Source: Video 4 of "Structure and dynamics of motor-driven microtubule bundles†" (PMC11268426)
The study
The authors mix purified, GMPCPP-stabilised microtubules (bovine brain tubulin) with Xenopus kinesin-14 (XCTK2), a motor that crosslinks and moves microtubules, and ATP. No cells are present. They vary the depletant polyethylene glycol (PEG, 35 kDa), which pushes microtubules together, and compare bundle structure and motion at several scales.

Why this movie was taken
To see individual filaments inside a dense bundle. About 1 in 10,000 microtubules carries Alexa Fluor 488 and is shown in yellow; the surrounding bundle is present but not shown. The movie covers two conditions, no PEG and 1% PEG. They are probably shown one after the other in that order, since the first and last frames differ in view and scale; this order comes from the supplement's description and is not labelled in the two frames seen. Scale bar 10 µm in the first view, 5 µm in the last. A clock in seconds is printed (0 s in the first frame, 183 s in the last) and may restart between conditions. Imaging was probably confocal.

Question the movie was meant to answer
How do individual microtubules move within a kinesin-14 bundle, and does their motion depend on PEG?

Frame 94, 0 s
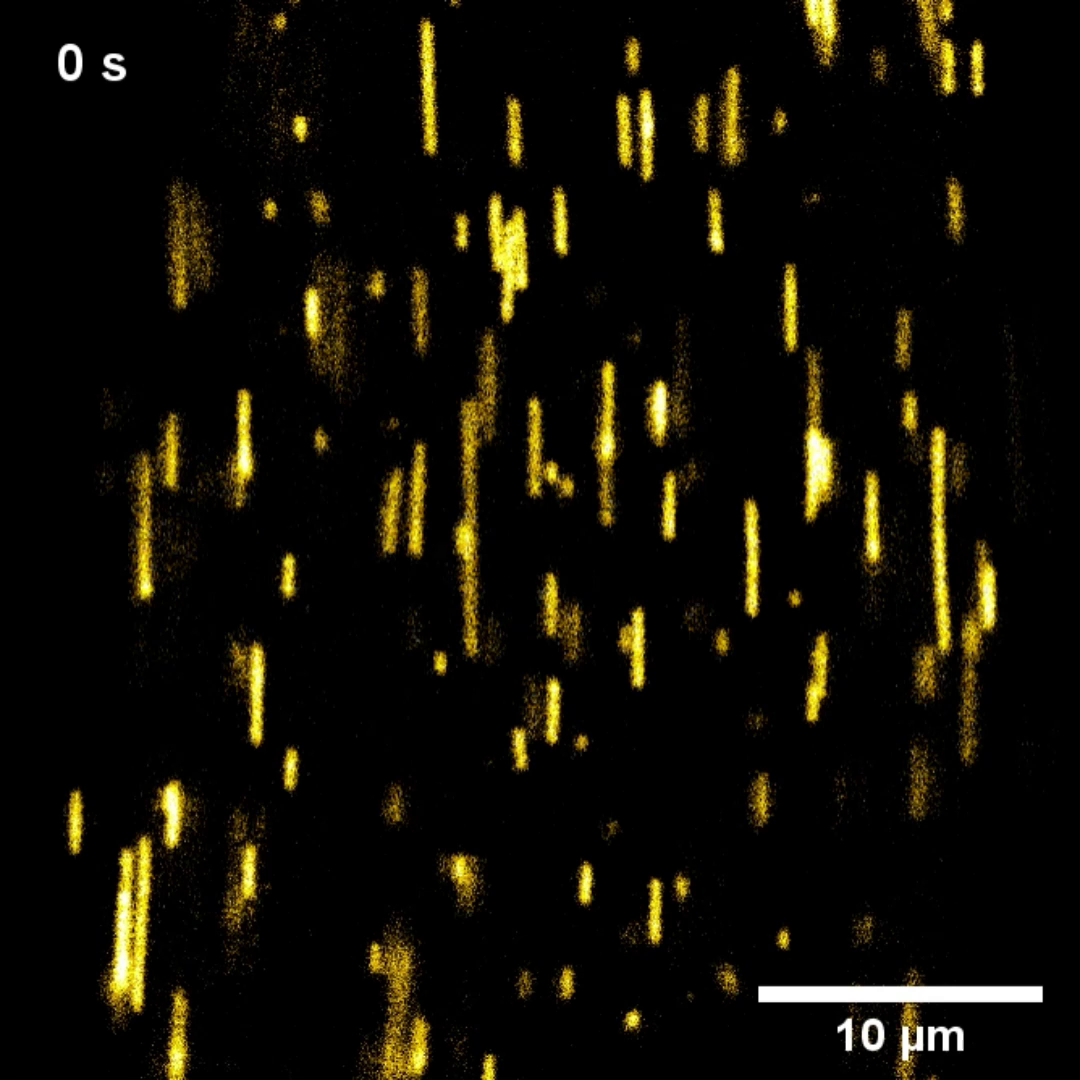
This is a stripped-down spindle-like material: stabilised microtubules, the kinesin-14 XCTK2 and ATP. GMPCPP keeps the filaments from growing or shrinking, so any displacement should come from motor forces, bundle flow or diffusion. From other work, a kinesin-14 holds one microtubule with its ATP-independent tail while its motor heads pull toward the minus end of a neighbour. With the fly kinesin-14 Ncd, antiparallel pairs slide once ATP is added, whereas parallel pairs stay locked in place (PMC7244531); XCTK2 probably behaves alike. PEG adds a depletion attraction that packs filaments more tightly, which could aid motor crosslinking or increase friction. The experiment asks how single filaments move in this crowd and whether PEG alters that.

The bundle, introduced by a title card as the 0% PEG case, is already strongly aligned: nearly every labelled microtubule lies along one shared axis, with only slight tilts. Each tracer stands for roughly 10,000 unseen neighbours, so the dark gaps are probably packed with microtubules. Most tracers are about 1–5 µm long; the longest and brightest streaks may be overlapping filaments, and dots are probably short fragments. Blurred tracers probably lie at other depths, suggesting a thick bundle. Alignment does not reveal polarity, and one frame cannot show whether neighbours are sliding in opposite directions, drifting together or staying locked.

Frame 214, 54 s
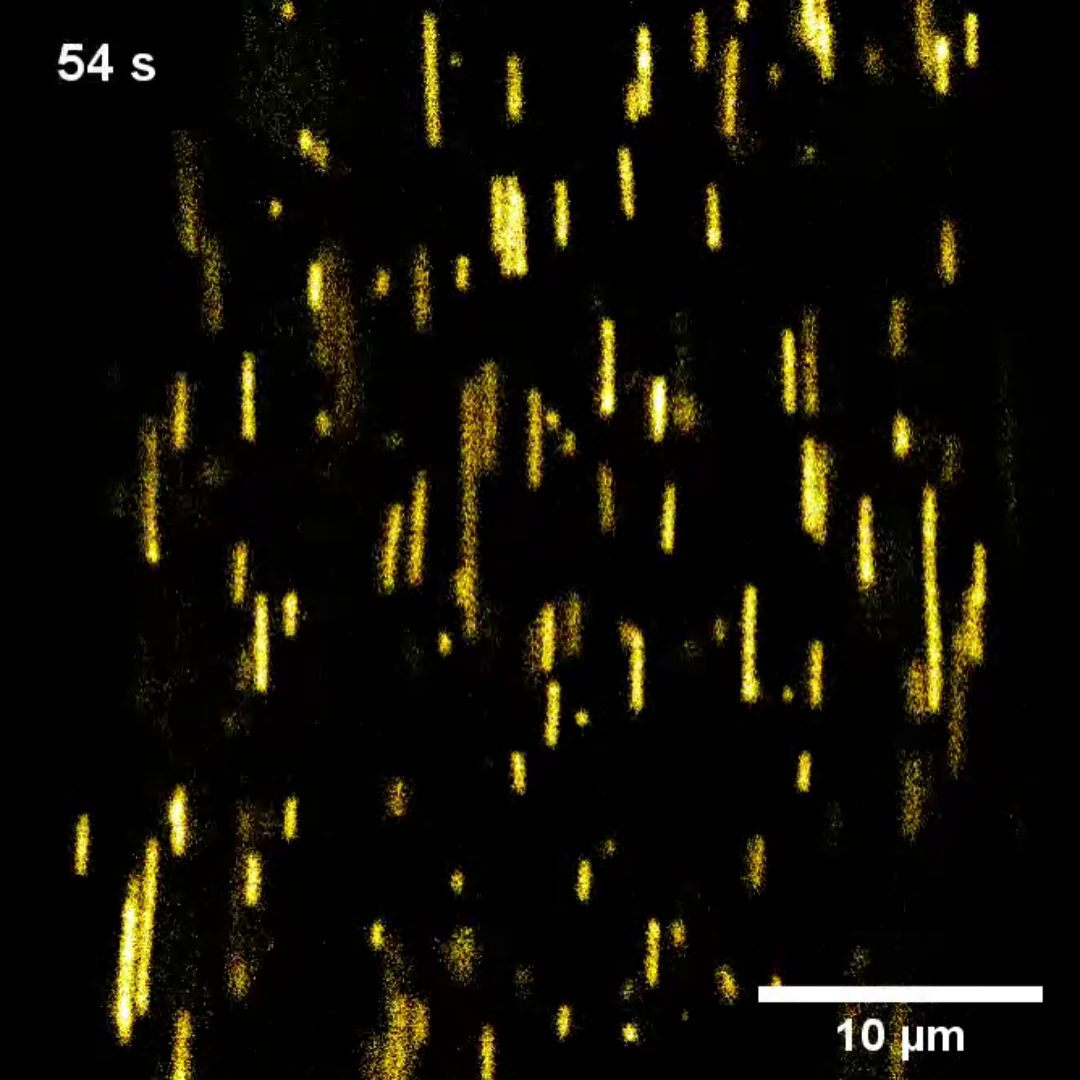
The bundle is sliding internally: its microtubules move both ways along the shared axis, which rules out drift of the whole bundle as the main cause. The clearest pair lay side by side at 0 s, and its members have since moved roughly 2 µm each in opposite directions, a relative speed of about 75 nm/s. Another filament near the bundle's middle covered about 3 µm at an almost constant 55 nm/s, and such steady progress points to directed motor transport rather than diffusion. Several long streaks also separated into two filaments, confirming that they were overlaps.

XCTK2 is probably driving antiparallel neighbours apart, which implies that microtubules of both polarities are mixed at close range, although polarity itself is unmarked. Some filaments barely moved, perhaps because neighbours of both polarities pull on them equally or because crosslinks to parallel neighbours hold them. Alignment survives, so sliding rearranges filament positions without visibly buckling filaments or disordering the bundle.

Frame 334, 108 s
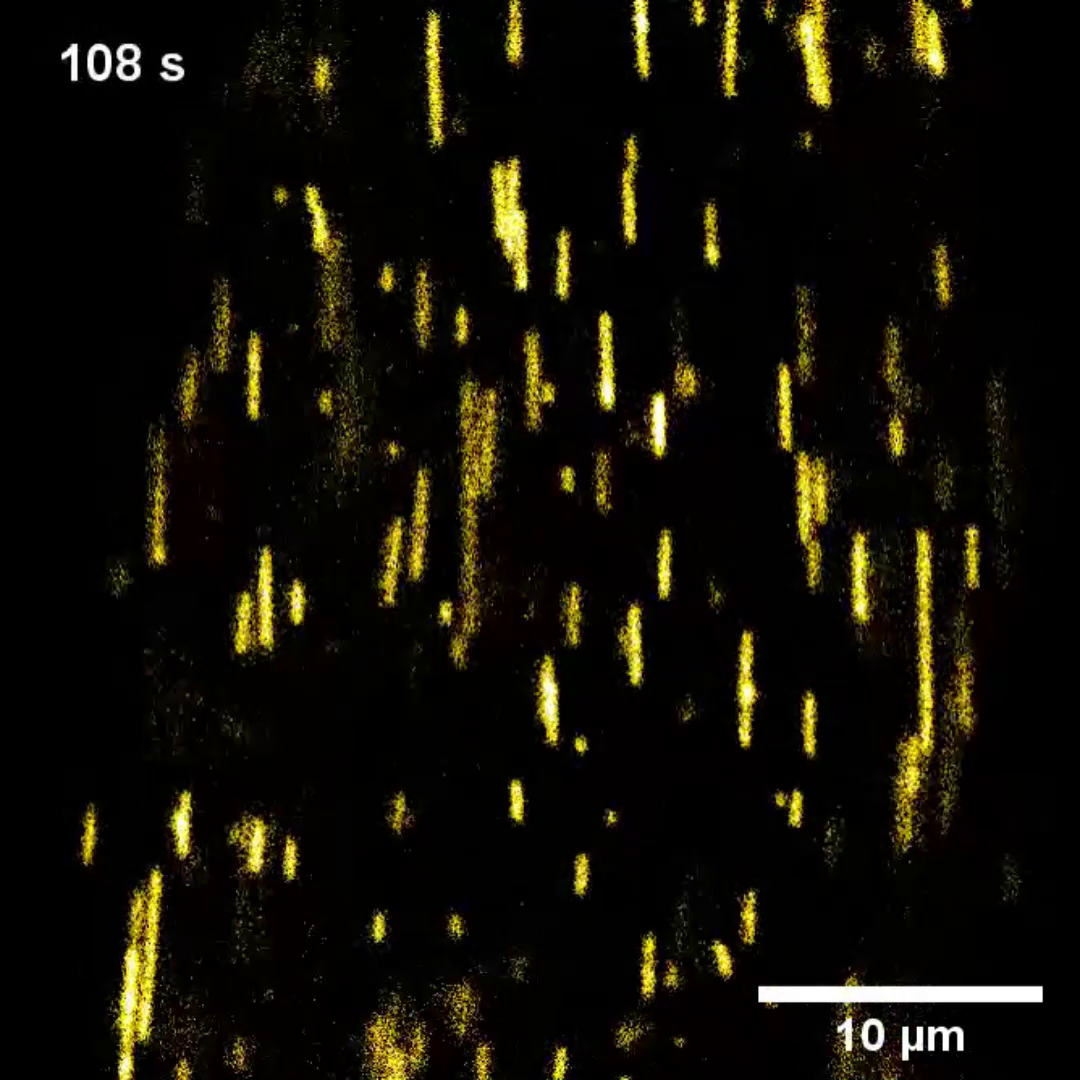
The bundle keeps sliding internally at about its earlier pace, but many of its microtubules turn around midway. Until about 70 s, labelled filaments moved the two ways in nearly equal numbers; by 90–108 s about three times as many went one way. Several filaments across the bundle reversed within seconds of one another, between about 63 and 90 s, all in the same sense. One that had scarcely moved for a minute crept a little one way, then ran about 2 µm the other by 108 s, near 56 nm/s. A shared drift of roughly 10 nm/s could account for the changed balance, but not for that run, so its motor pull probably changed too.

Close neighbours still counter-slide. On one flank, a short microtubule and a longer one about 1 µm away have slid past each other, moving roughly 1.8 and 1.6 µm in opposite directions. Sliding also brings filaments together: two that lay almost end to end in the middle now overlap. The bright upper cluster has lengthened by about 1 µm, probably as its members telescope apart. On the opposite flank, many filaments moved the same way by 1–2 µm, while a few went the other way or barely moved. A local polarity bias or shared drift could do this, and without polarity marks the two cannot be separated.

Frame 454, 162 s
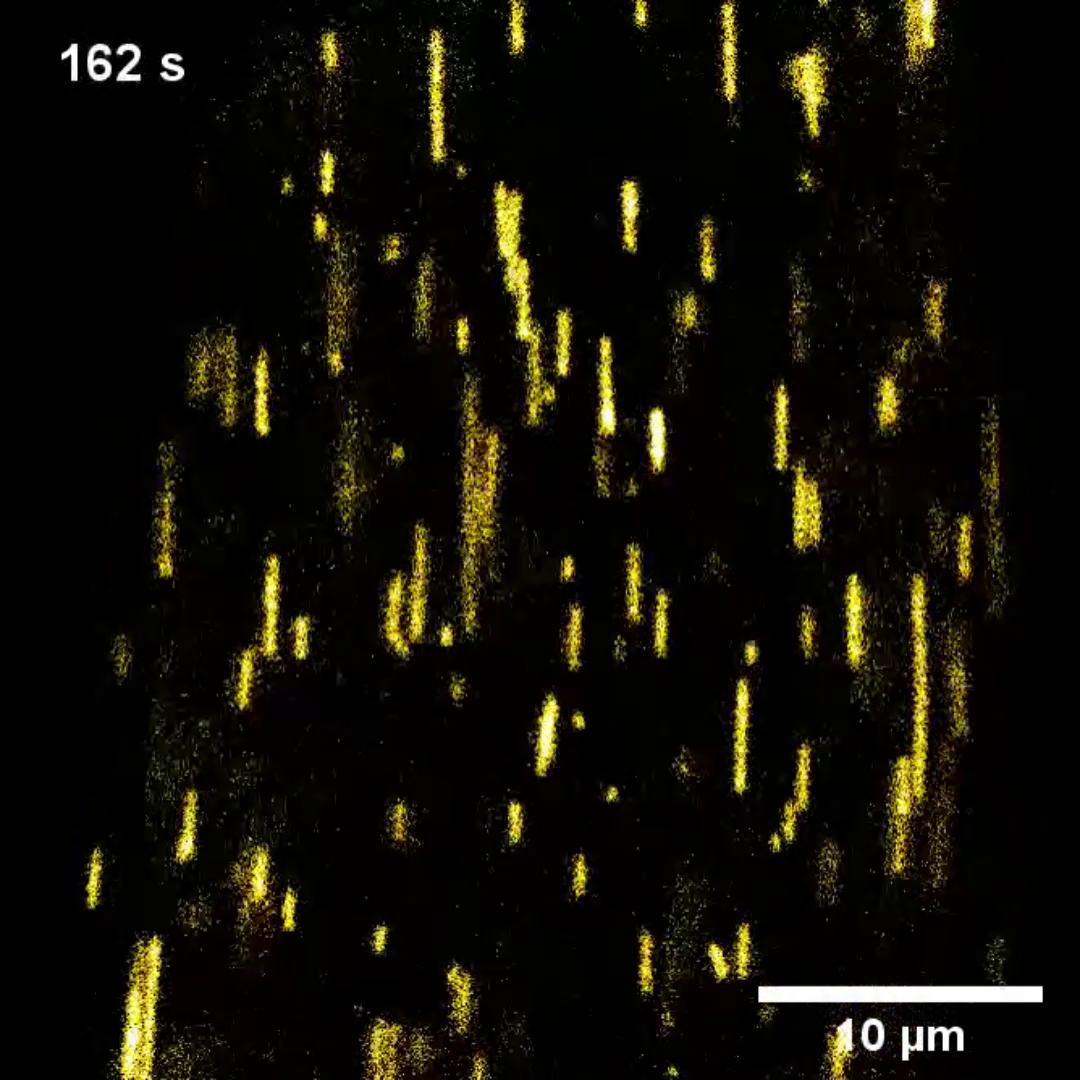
The microtubules are still sliding at close range, and one encounter shows it especially well. Near the middle, two filaments about 1 µm apart approached, came side by side and passed, each moving about 2 µm in opposite directions (relative speed near 75 nm/s). Neither visibly slowed as they passed, probably because each is crosslinked by XCTK2 to many unseen neighbours, so no single pairing sets its speed.

Speeds still vary locally. The filament that turned around in the last interval travelled almost 3 µm more past a neighbour that stayed nearly still, while a short fragment nearby advanced quickly and then slowed, perhaps as its crosslinked neighbours changed. The large upper cluster telescoped out by another 1 µm or so. Continued sliding without buckling suggests the crosslinks turn over as filaments move.

The one-way bias that followed the reversals has persisted and strengthened: by 144–162 s, six or seven times as many followed filaments move that way as the other, on both flanks. Yet the typical speed is unchanged at about 17 nm/s, so a slow shared drift of some 10 nm/s is probably laid over continuing internal sliding.

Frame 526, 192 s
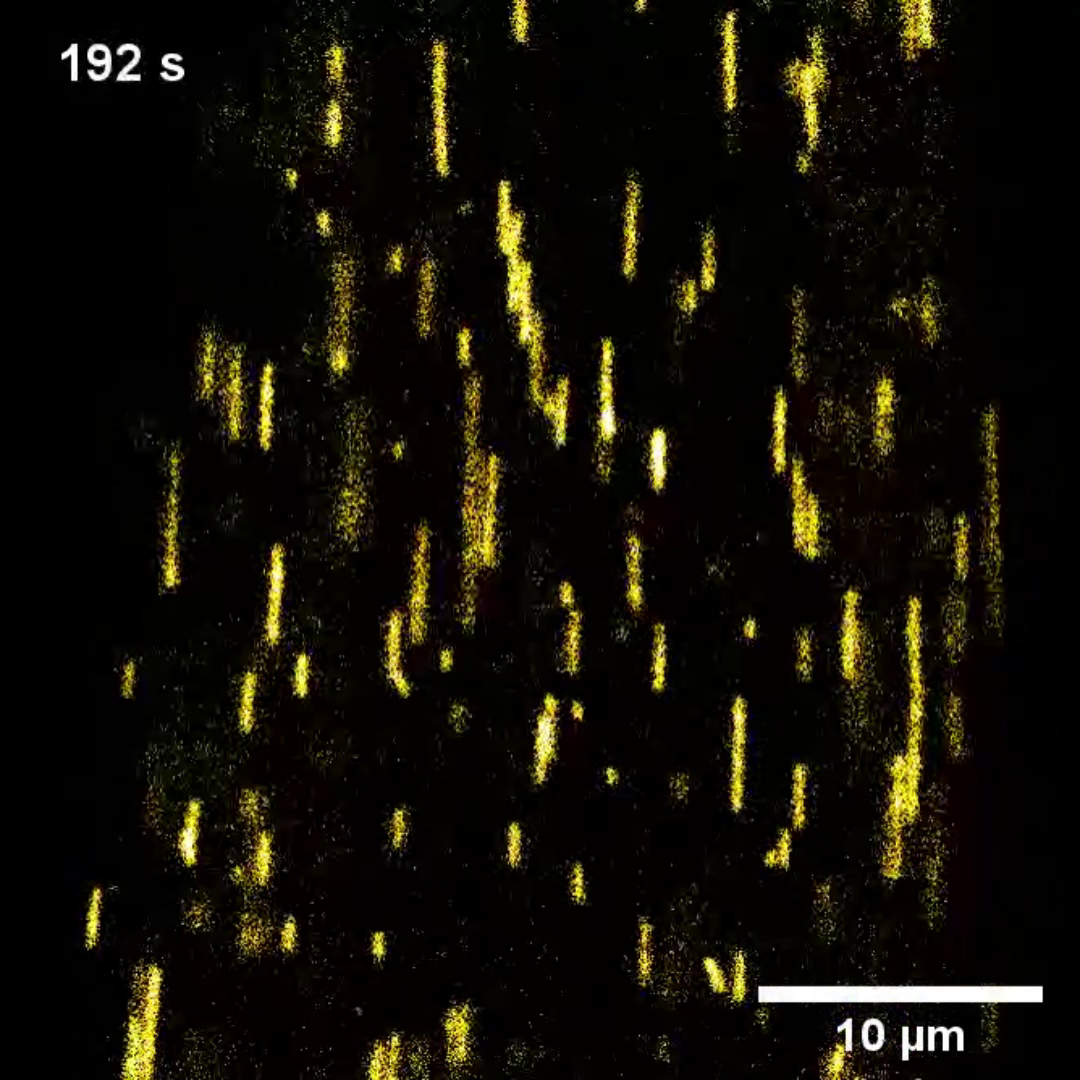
The microtubules keep sliding after more than three minutes, so the motors still have usable ATP. Near one end of the bundle, two short fragments converge on almost the same track, one covering about 1.7 µm and the other about 0.5 µm the opposite way. They close at roughly 73 nm/s, near the earlier pair speeds.

Close neighbours still behave differently. Near the middle, one filament advances about 1.4 µm while another less than 1 µm away hardly moves; a third runs about 2.4 µm (80 nm/s) past the foot of the long tilted cluster. Shared drift cannot produce such differences. They probably reflect which unseen neighbours XCTK2 links each filament to, with near-still filaments perhaps pulled both ways.

A streak that held its upper end while its lower end moved about 1 µm onward is probably an overlapped pair telescoping, since GMPCPP should prevent growth. Most movers still share one direction, so some drift or polarity bias persists.

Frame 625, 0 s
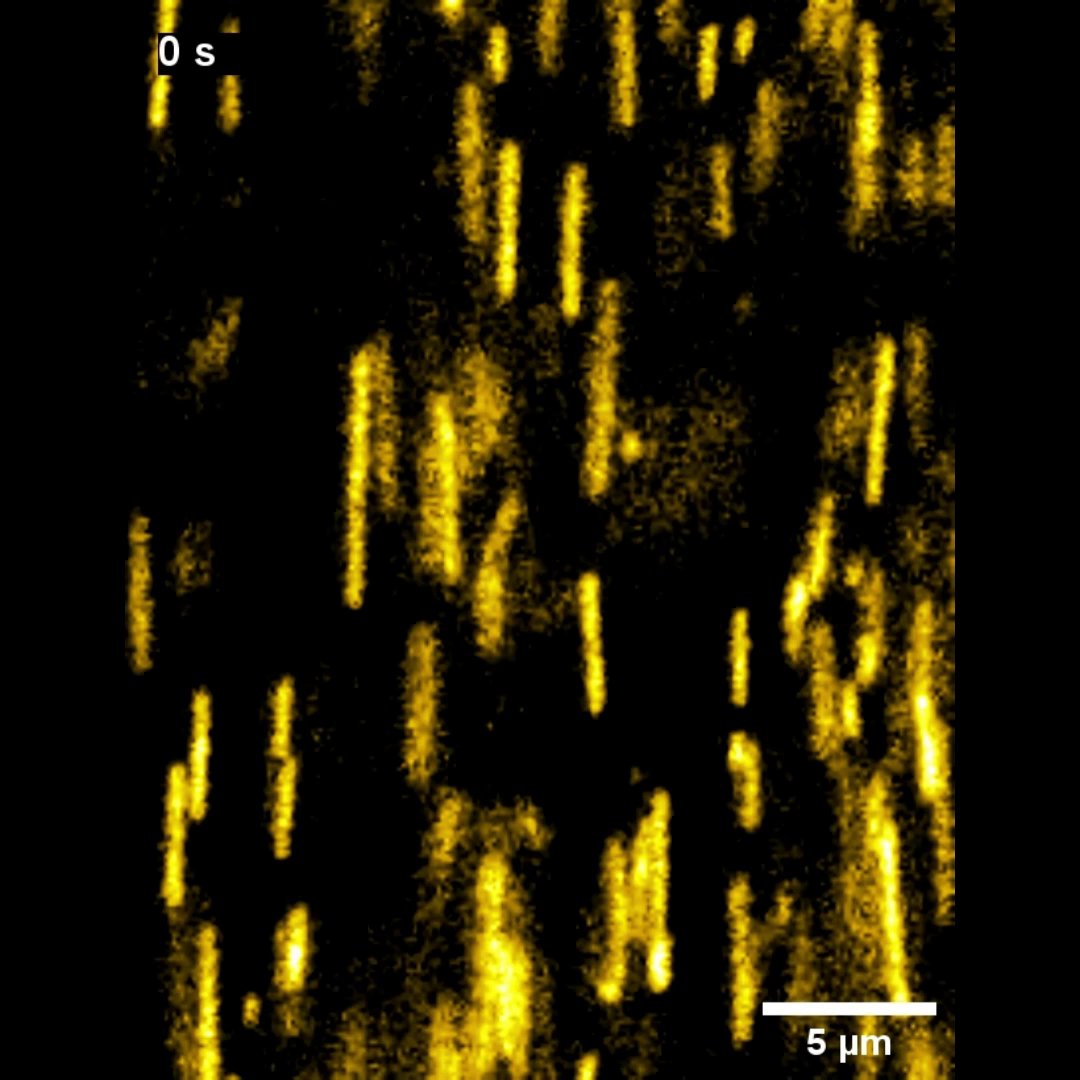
This is a new bundle, introduced by a card reading 1% PEG, and its clock restarts, so no filament carries over. Depletion should now press microtubules together, adding to XCTK2 crosslinking, yet this bundle has much the same order: nearly all tracers follow one axis. Clear single filaments are mostly about 2.5–5 µm long; a streak over 7 µm is either an unusually long filament or an overlap. A few tracers on one flank tilt or curve around a small gap, perhaps a local packing defect.

Brighter clusters of tracers do not by themselves show tighter packing, since the neighbours are unlabelled and depth and imaging may differ. Motion cannot be judged yet. Without PEG, steady filaments moved at roughly 55–80 nm/s at their fastest. If extra crowding adds friction, these should slow; if motors dominate, speeds should stay similar. Two staggered, overlapping neighbours near one edge offer a good test.

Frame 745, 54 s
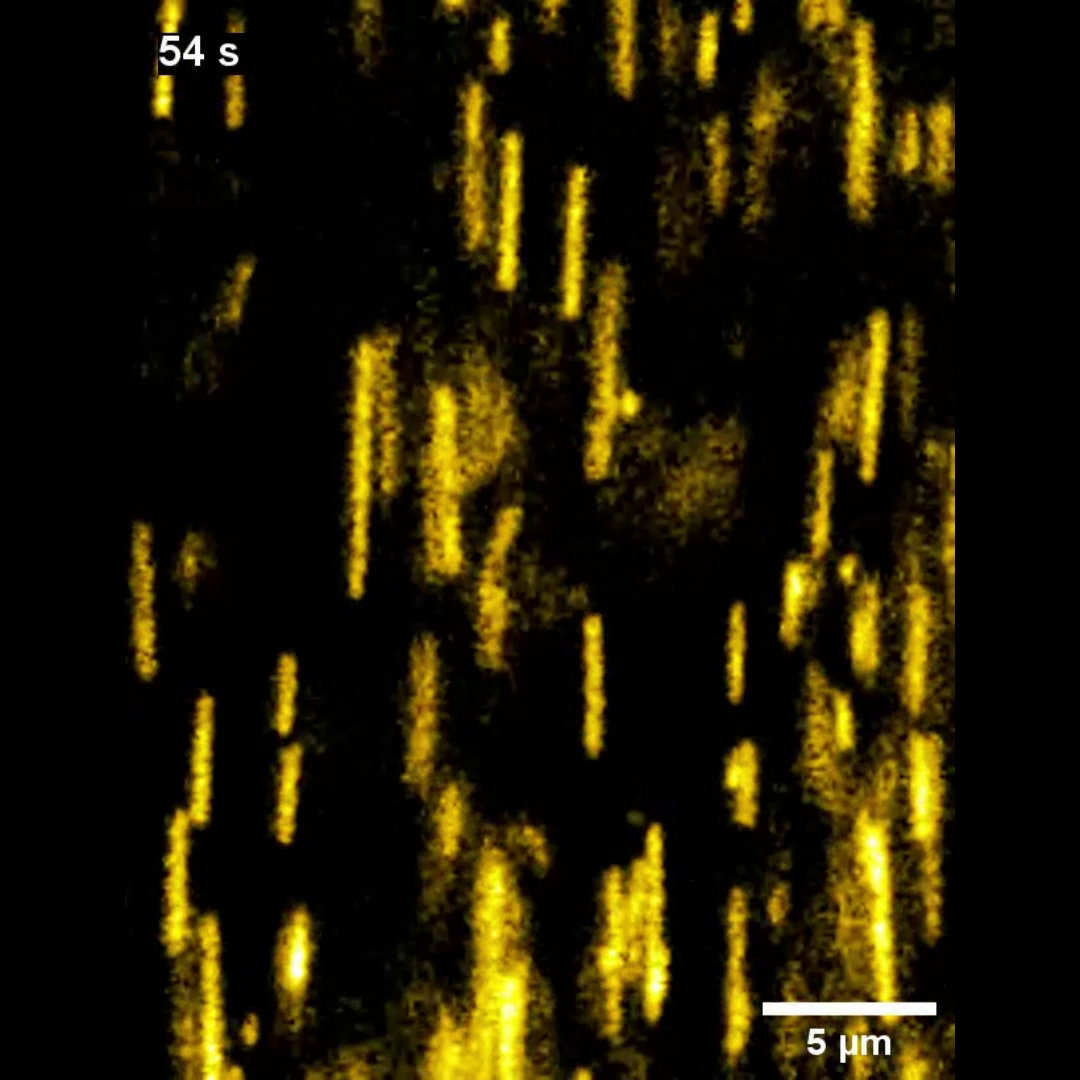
With 1% PEG, the microtubules still move, but more slowly and with less clear two-way sliding. The fastest easily followed filaments cover about 1.2–1.4 µm, or 22–26 nm/s, against roughly 55–60 nm/s for the fastest over the same interval without PEG. In the staggered test pair, one filament moved about 1.4 µm and its neighbour barely 0.2 µm in the same direction, so their overlap has nearly vanished. A short fragment also slides about 1.2 µm along the side of a long, nearly still filament.

Direction now depends largely on position: most movers toward one end of the bundle head that way, while most toward the other end head the opposite way. That resembles stretching along the axis, with filaments carried apart by an extending bundle. A gradient of similar size may exist without PEG, but there it was buried under much larger counter-streaming; here neighbours differ little in speed, so the pattern shows. A few exceptions run against their surroundings, so some local sliding persists. Depletion may pack filaments closely enough to raise friction between them or restrict XCTK2, though one bundle cannot separate PEG from differences in motor density.

The curved tracers beside the gap were partly overlaps: one streak has separated into two nearly straight filaments.

